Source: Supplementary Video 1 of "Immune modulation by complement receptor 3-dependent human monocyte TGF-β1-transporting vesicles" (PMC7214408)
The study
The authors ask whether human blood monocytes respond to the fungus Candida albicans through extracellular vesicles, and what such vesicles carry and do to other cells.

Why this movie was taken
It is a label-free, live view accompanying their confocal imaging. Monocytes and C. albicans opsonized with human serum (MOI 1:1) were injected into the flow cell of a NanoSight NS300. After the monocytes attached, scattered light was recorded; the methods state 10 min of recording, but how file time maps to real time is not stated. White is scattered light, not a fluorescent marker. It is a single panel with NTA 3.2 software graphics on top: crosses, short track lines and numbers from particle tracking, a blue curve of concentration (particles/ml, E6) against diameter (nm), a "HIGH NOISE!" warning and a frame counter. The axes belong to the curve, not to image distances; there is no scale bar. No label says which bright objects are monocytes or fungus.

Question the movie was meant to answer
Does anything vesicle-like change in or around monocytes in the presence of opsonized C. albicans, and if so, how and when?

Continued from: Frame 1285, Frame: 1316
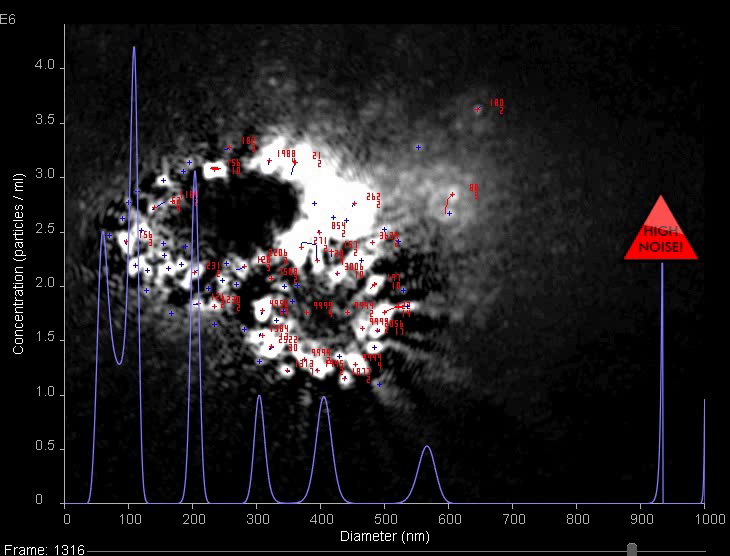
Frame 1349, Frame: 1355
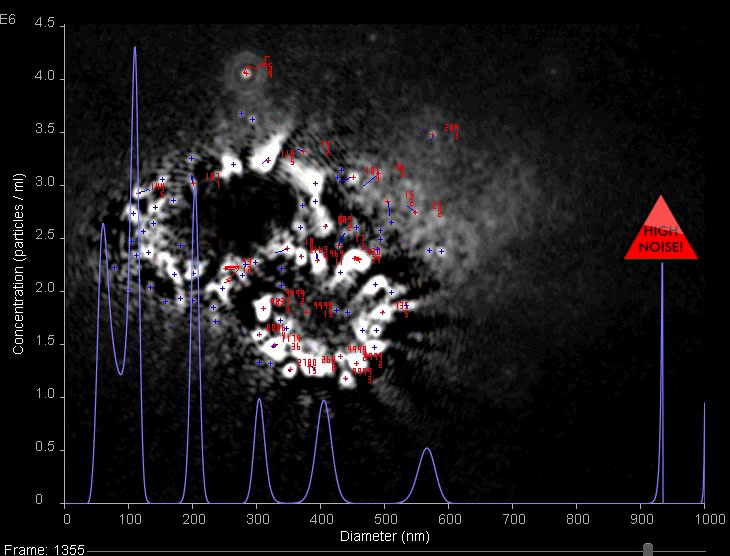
The upper body empties its bulge almost completely, so the sustained filling was another long phase of the same irregular course. The broad mass first contracts to a compact lobe beside the dark centre, then shrinks in steps to a thin, mottled flank. As it retreats it exposes a rod-like knob on the top edge, which ends tapered outward. That knob and its neighbour hold their positions for most of the emptying, which argues against rotation and fits granules or particles dispersing locally, though a focal shift of the flank remains possible.

The haze thins near the flank as the bulge empties but keeps its strength farther out, so it becomes flatter rather than reaching farther. Part of the near signal may be glare from the bulge; the unchanged outer part cannot be. Crowded vesicles spreading out would fit, as would membrane leaving focus; small particles flicker in it, but none is followed out of the cell.

The particle above the top edge sharpens from a faint blur into a bright ringed disc, moves outward, then dims and drifts sideways, so it probably diffused into focus rather than budded. A clump on the lower rim forms briefly and scatters.

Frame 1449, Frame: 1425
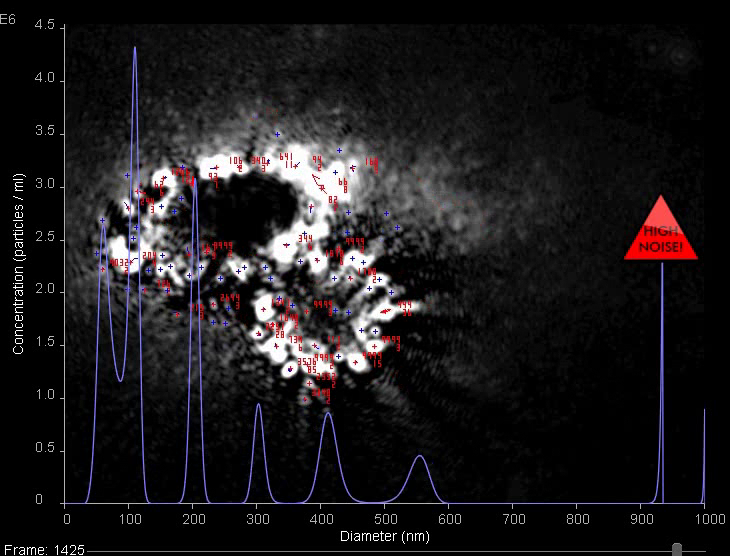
The upper body refills the bulge it had just emptied, though less than before, then redistributes the material along its edge. A saturated lobe returns quickly on the contact-side flank, thins, refills more broadly, then splits into a top-flank mass and a compact junction mass. By the end scattering forms a nearly continuous arc over the dark centre, taking in the rod-like knob's position. Granules or particles shifting along the edge would fit, and granules on the lower body's rim hold their places, so the pair is not turning; a focal shift of the upper body remains possible. Clumps form and scatter at successive sites on its lower rim, leaving one on the flank opposite the bulge.

The haze goes on fading, by about a quarter here, and breaks into a speckled patch separated from the flank by a darker gap. A single ringed particle resolves just outside this patch and stays distinct for a while before blurring. This fits a drifting, thinning cloud of particles, though patchy focus could look similar, and their origin is not seen. The remaining haze then lies nearer the flank and also covers the top edge. The earlier ringed particle drifts away and fades, and another appears far from both bodies.

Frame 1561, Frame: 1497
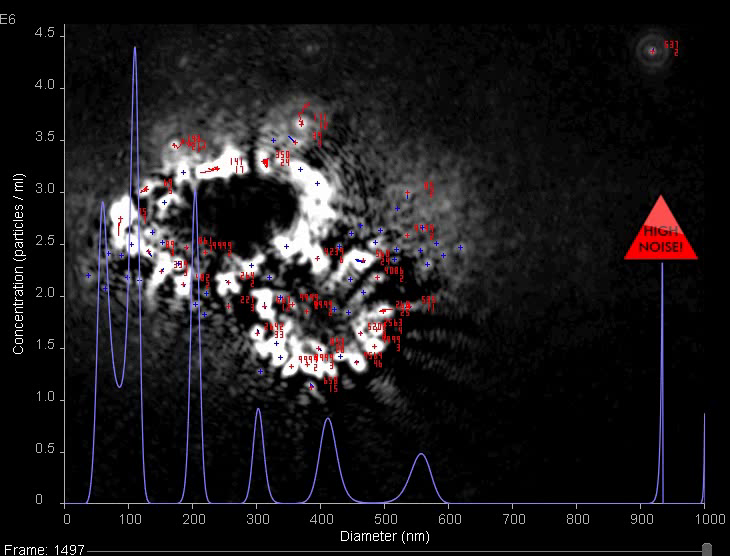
The upper body keeps shifting scattering material along its edge. The junction mass first enlarges, then the upper flank fills while the junction thins. The junction later refills, and the two join in a smooth, curved band hugging the dark centre. Material also gathers on the flank opposite the contact, which becomes clearly brighter, so scattering is now spread around the whole body instead of piled at the contact. Mobile granules or surface-held particles still fit. Top-edge spots and the lower body's edge spot stay largely in place, so rotation is unlikely, though a local focus shift is not excluded.

The haze holds level near the flank but keeps fading farther out, and ends as a speckled patch separated from the flank by a darker gap. That is how a dispersing, no longer replenished vesicle cloud might look, but its particles are not traced to a cell.

A ringed particle appears just beyond the top edge, is lost, and is later seen farther out. By the end one lies nearer the edge and a fainter one beyond, so identities are uncertain and no budding is visible. The distant particle sharpens into rings, as diffusion into focus predicts. Vesicle release remains plausible but undemonstrated.

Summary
Monocytes bind serum-coated *C. albicans* through complement, Fc and lectin receptors. In other work, this drives actin remodelling, phagocytosis and often vesicle output, by budding or exosome fusion. Here two scattering bodies of similar size, with dark centres, stay pressed together throughout. A yeast cell should look much smaller than a monocyte, so both are probably monocytes, but neither is labelled. The frame slider ends at 1497; the same group later recorded 60 s videos at 24 frames per second (PMC8822622), so this clip probably shows less than a minute. At frame 436 the medium is nearly empty. Near 630 the lower body brightens abruptly and settles. By 722 material gathers at the contact and a haze appears outside it. From 760 the upper body carries a saturated bulge that fills and empties irregularly, with near-emptying by 1355. The haze grows smoothly and widens, peaks near 1150–1165, then fades; by 1497 it is below half its peak, while scattering spreads around the upper body's edge. Spots that hold position argue against rotation of the pair, not against local focal shifts. Free ringed particles come and go, mostly as diffusion predicts.

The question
The movie answers partly. Vesicle-like changes do occur: a haze starts beside the contact between 691 and 722, widens until about 1160, then thins, and ringed particles resolve in it between 1263 and 1316 and at its edge by 1425. The authors describe the movie as vesicle formation and release, and a burst-like cloud of particles is compatible with that. Budding is never seen. The particle beyond the top edge at 1026 came into focus already free, and the separation by 1204 is probably the same particle leaving after contact. Thin membrane, aggregates or defocused scatter remain possible for the haze. Without an identified fungus or a monocyte-only control, the movie cannot show that *C. albicans* caused these changes. The noise-flagged size curve includes cell structures, so it cannot count vesicles.

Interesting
1. The haze rises and falls once over roughly 800 recorded frames and hardly follows the bulge's rapid changes. Its texture reshuffles much faster than the lower body's granules, suggesting small moving particles. I am fairly sure glare is not its main source, but unsure it is vesicular. Label membranes and CD63 or CD9, and compare monocytes alone, fungus alone and serum.

2. The upper body's bulge fills and empties every 30–150 recorded frames, a few seconds at 24 frames per second. Blebs take 10–30 s to expand and 1–2 min to retract (PMC4632591), and human macrophages need about 7 min to engulf *C. albicans* (PMC3305454). Mobile granules, surface-held particles or focal shifts fit better. Confidence in the time scale is moderate. Repeat with a time stamp, labelled actin and membrane in 3D, and fixed cells.

3. A large ringed particle seems to touch the upper body, stay at its edge and leave again (1126–1204), suggesting reversible contact. Its track is nearly continuous, but overlap would look the same. Add prelabelled vesicles, track them in 3D and block complement or Fc receptors.

